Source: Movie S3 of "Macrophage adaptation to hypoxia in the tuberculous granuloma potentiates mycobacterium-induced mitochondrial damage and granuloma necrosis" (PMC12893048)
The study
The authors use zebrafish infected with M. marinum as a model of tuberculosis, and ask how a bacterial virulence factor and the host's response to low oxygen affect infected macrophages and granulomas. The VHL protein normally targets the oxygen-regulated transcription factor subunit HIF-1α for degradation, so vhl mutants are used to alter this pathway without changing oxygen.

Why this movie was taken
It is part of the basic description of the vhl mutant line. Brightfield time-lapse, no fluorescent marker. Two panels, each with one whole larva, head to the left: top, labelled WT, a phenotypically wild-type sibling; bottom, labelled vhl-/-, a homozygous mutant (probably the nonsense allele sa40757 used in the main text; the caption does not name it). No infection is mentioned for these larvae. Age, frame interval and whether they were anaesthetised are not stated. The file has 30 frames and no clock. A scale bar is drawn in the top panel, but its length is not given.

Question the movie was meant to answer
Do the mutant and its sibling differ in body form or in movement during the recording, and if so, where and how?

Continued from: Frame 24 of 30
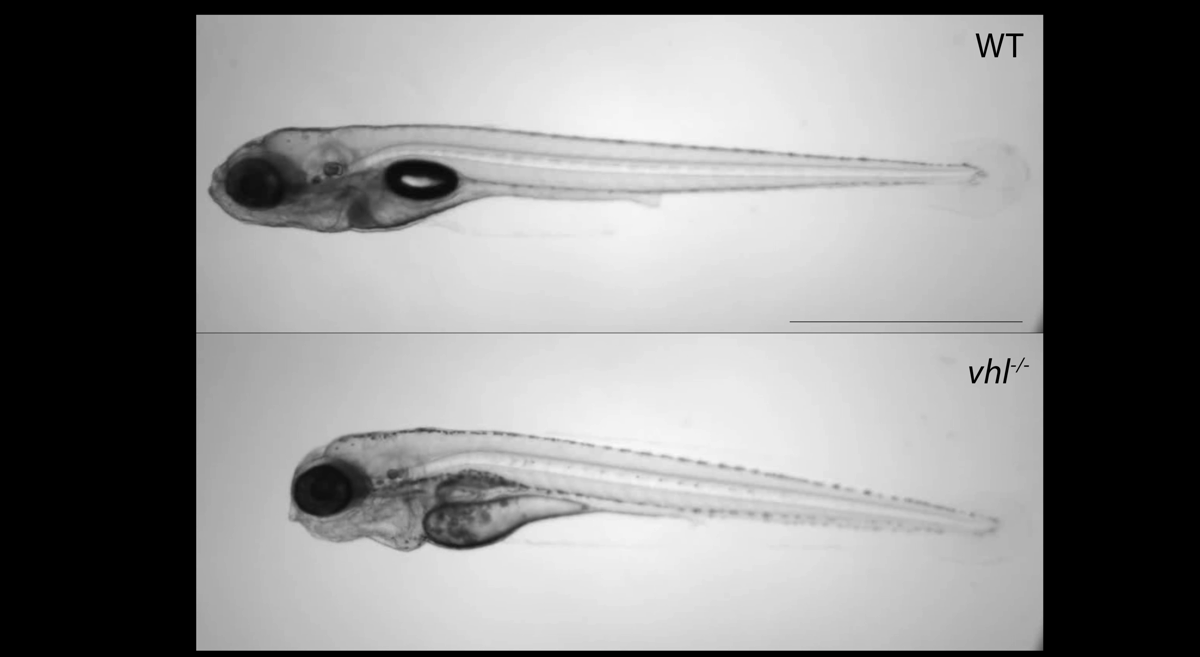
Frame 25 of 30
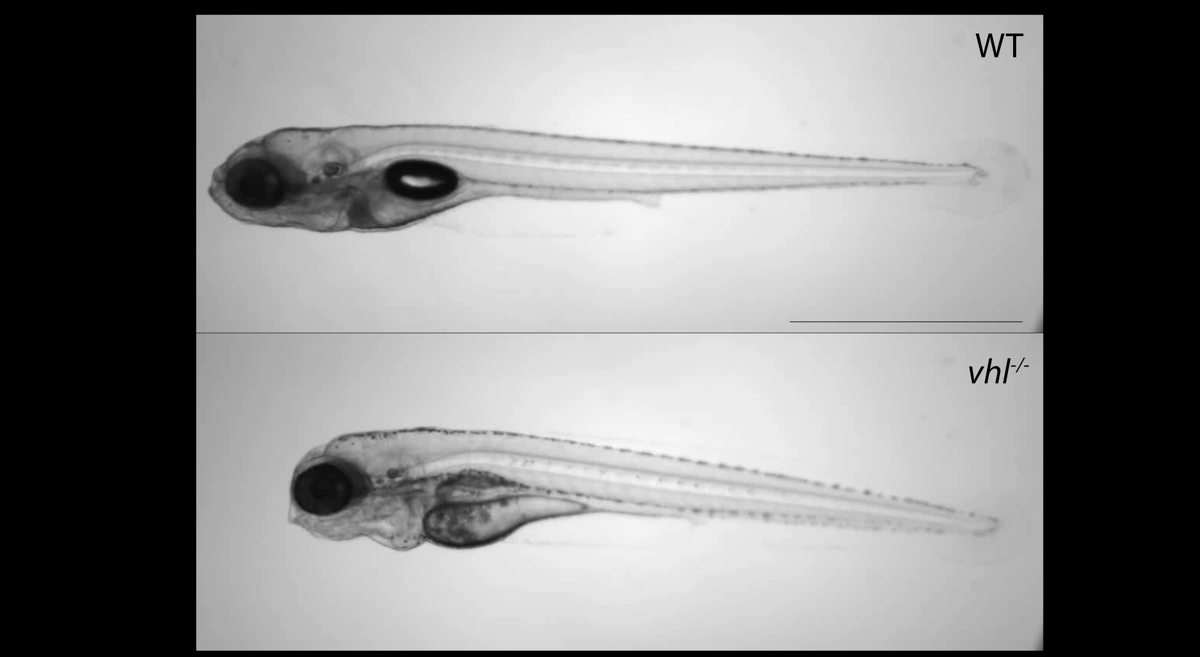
The mutant opens its mouth again, two frames after the last opening. Its eye and otoliths rise slightly, but its lower jaw tip goes the opposite way, down, widening the gap below the eye and changing a blunt snout into a more pointed profile. Muscles lowering the jaw would produce this, as in the water-drawing phase of buccal pumping, and the repeat makes a chance gape less likely.

The throat floor and the ventral bulge rise with the head, but the notch between them keeps its depth, so a matching expansion of the throat is not visible here. The heart's oval stays even and pale, so the heart gives no sign of driving the jaw. The openings are unevenly spaced and may be undersampled, and no breathing rate can be given. The sibling's heart continues to change but its jaw makes no such stroke, and neither trunk bends to swim.

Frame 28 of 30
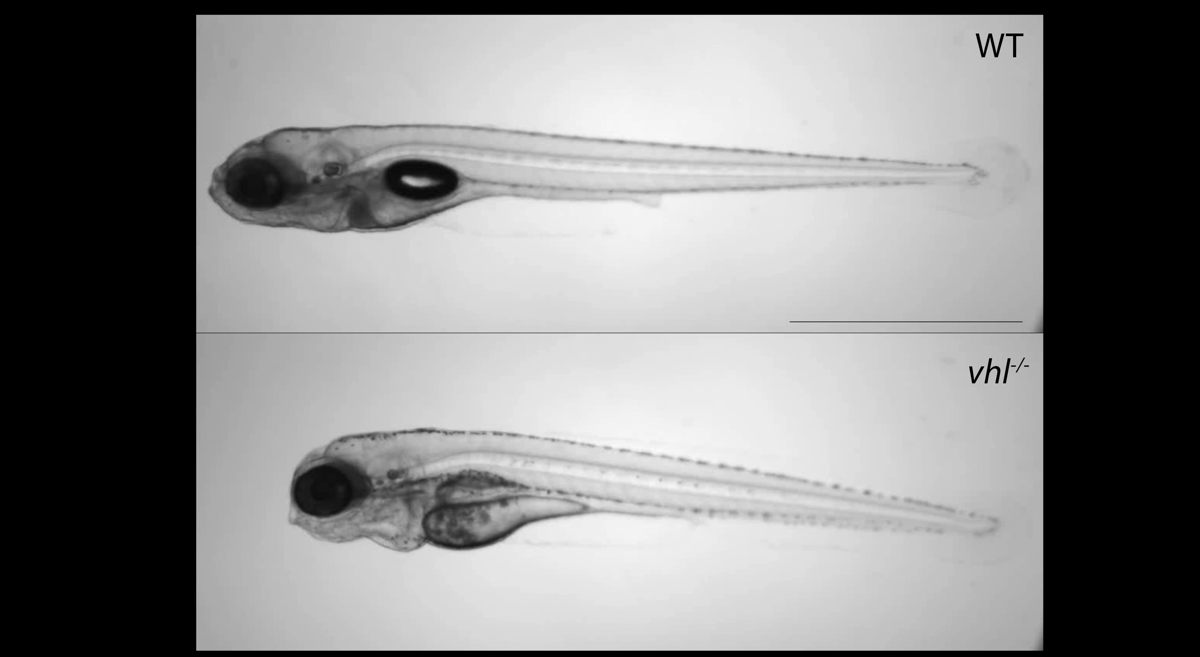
The mutant closes its mouth and opens it again. The lower jaw recovers over two frames, shutting the mouth at 27, and then drops at 28, giving a pointed snout once more. A complete close and reopening within three frames continues the repeated pattern expected of buccal pumping, in which raising the jaw pushes water over the gills and lowering it draws water in. The frames do not show the water, and strokes between frames could be missed.

The head lifts slightly at 27, when the heart's oval again takes on its bright upper and darker lower parts, then dips clearly at 28 as the oval returns to even and pale. This is the same pairing of head and heart seen before, so the heart remains a likely cause of much of the rocking. The mouth is shut at the lift and open at the dip, but elsewhere it has opened with the head up, so jaw and head are not locked together. The sibling's heart beats without visible jaw or head movement, and neither trunk bends to swim.

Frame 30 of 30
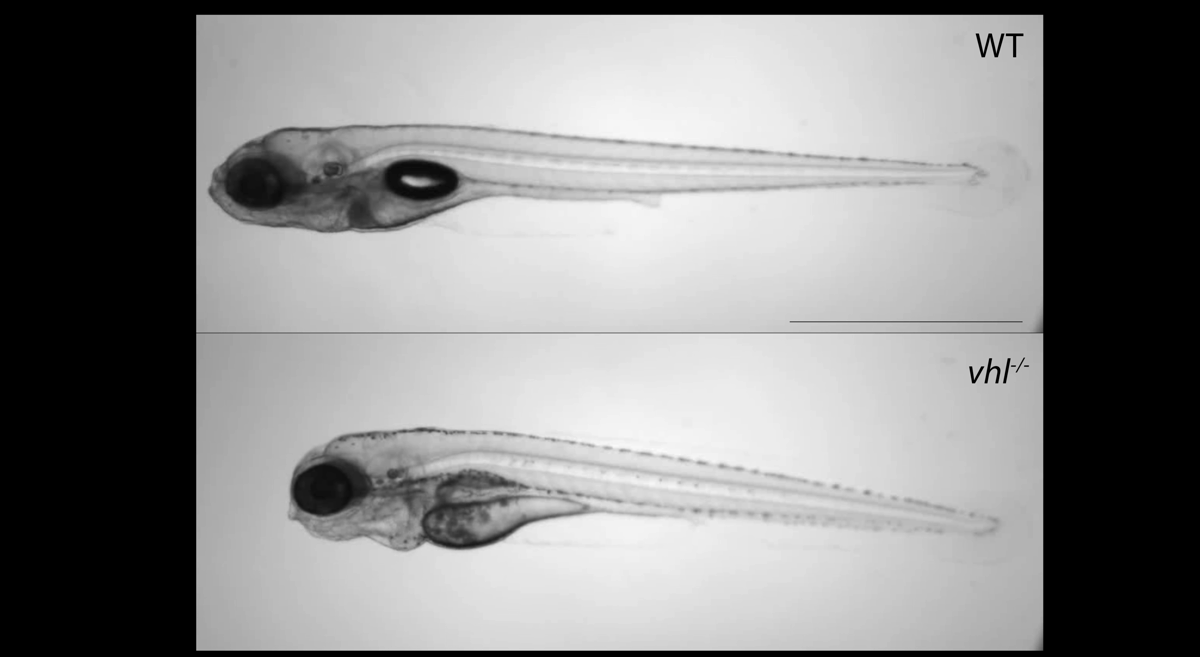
The mutant shuts its mouth in the last frame, after holding it open for two. The jaw tip rises further than the eye, so this is a jaw stroke as well as a lift of the head. The heart's oval breaks again into a bright upper and darker lower part at the same step, as at most earlier lifts.

Across the recording, loss of VHL goes with a distended heart region, retained yolk, a short jaw and no inflated swim bladder, plus two kinds of movement: at least seven mouth openings separated by closures, and a rocking of the head that tends to follow the heart. The sibling's heart beats throughout, but its jaw and head stay still, and neither trunk bends to swim. Repeated mouth strokes in the mutant fit the hyperventilation described in other vhl mutants (PMC7138166), but do not measure it. With one animal each, unknown timing and possible anaesthesia, these frames cannot establish a breathing rate, a heart rate or a cause.

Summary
VHL normally marks HIF-α for destruction when oxygen is present, so larvae without it should run low-oxygen responses in normal oxygen. From frame 1, the wild-type sibling has an inflated swim bladder and little yolk. The mutant is slightly shorter, has no inflated swim bladder, keeps a large mottled yolk, and has a short jaw and a swollen heart region. Its eye, ear, notochord and straight trunk have formed.

The mutant opens its mouth at least seven times (frames 2, 9–10, 13–15, 17–19, 23, 25–26 and 28–29), with the jaw shut in between and the throat floor drawn up at several closures. Its head rises over frames 1–9 and then rocks, most strongly at 17–20, while its tail stays in place. Its heart region alternates between an even pale oval and a two-part pattern about every four frames, and the head tends to lift with the two-part pattern. The sibling's heart beats throughout, but its jaw and head stay still. Neither trunk bends to swim. The recording has no clock, so no rate can be given.

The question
Largely answered for these two animals. Body form differs in every frame: the mutant has a swollen heart region, retained yolk, a short jaw and no inflated swim bladder, while its trunk remains straight. Movement also differs. Both hearts beat, but only the mutant repeatedly opens its mouth and rocks its head; its jaw moves by up to almost a tenth of the eye's height, while the sibling's shows no stroke. Buccal pumping is the likeliest reading of the jaw, and the heart probably drives much of the head's rocking. One larva per genotype, unknown frame interval and possible anaesthesia prevent any claim about hyperventilation, heart rate or typical mutant behaviour.

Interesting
1. The mutant keeps its yolk and lacks swim bladder gas. Slow yolk use and growth have been reported in vhl mutants (PMC7138166), but the missing gas could reflect delay or a failure to reach the surface to gulp air. Stage-matched siblings, surface-access tests and swim bladder markers could separate these.

2. The mutant's mouth opens both when the head is up and when it is down, whereas head height tends to follow the heart pattern. I therefore favour two sources, buccal pumping for the jaw and heartbeat for much of the rocking, with moderate confidence. The sibling's still jaw may mean resting breathing too shallow to see, or anaesthesia that silences it but not the mutant. High-speed imaging with a heart reporter, in many larvae at known anaesthetic dose and oxygen level, could time both rhythms.

3. The heart bulge keeps its outline while its interior changes. This suggests lasting distension, from pericardial fluid or an enlarged heart; confidence is low on which, and both are reported in vhl mutants (PMC5007981). A HIF-2α inhibitor improved heart contraction in such mutants (PMC4695098), so imaging a myocardial reporter with and without it in this line could test whether HIF signalling causes the swelling.

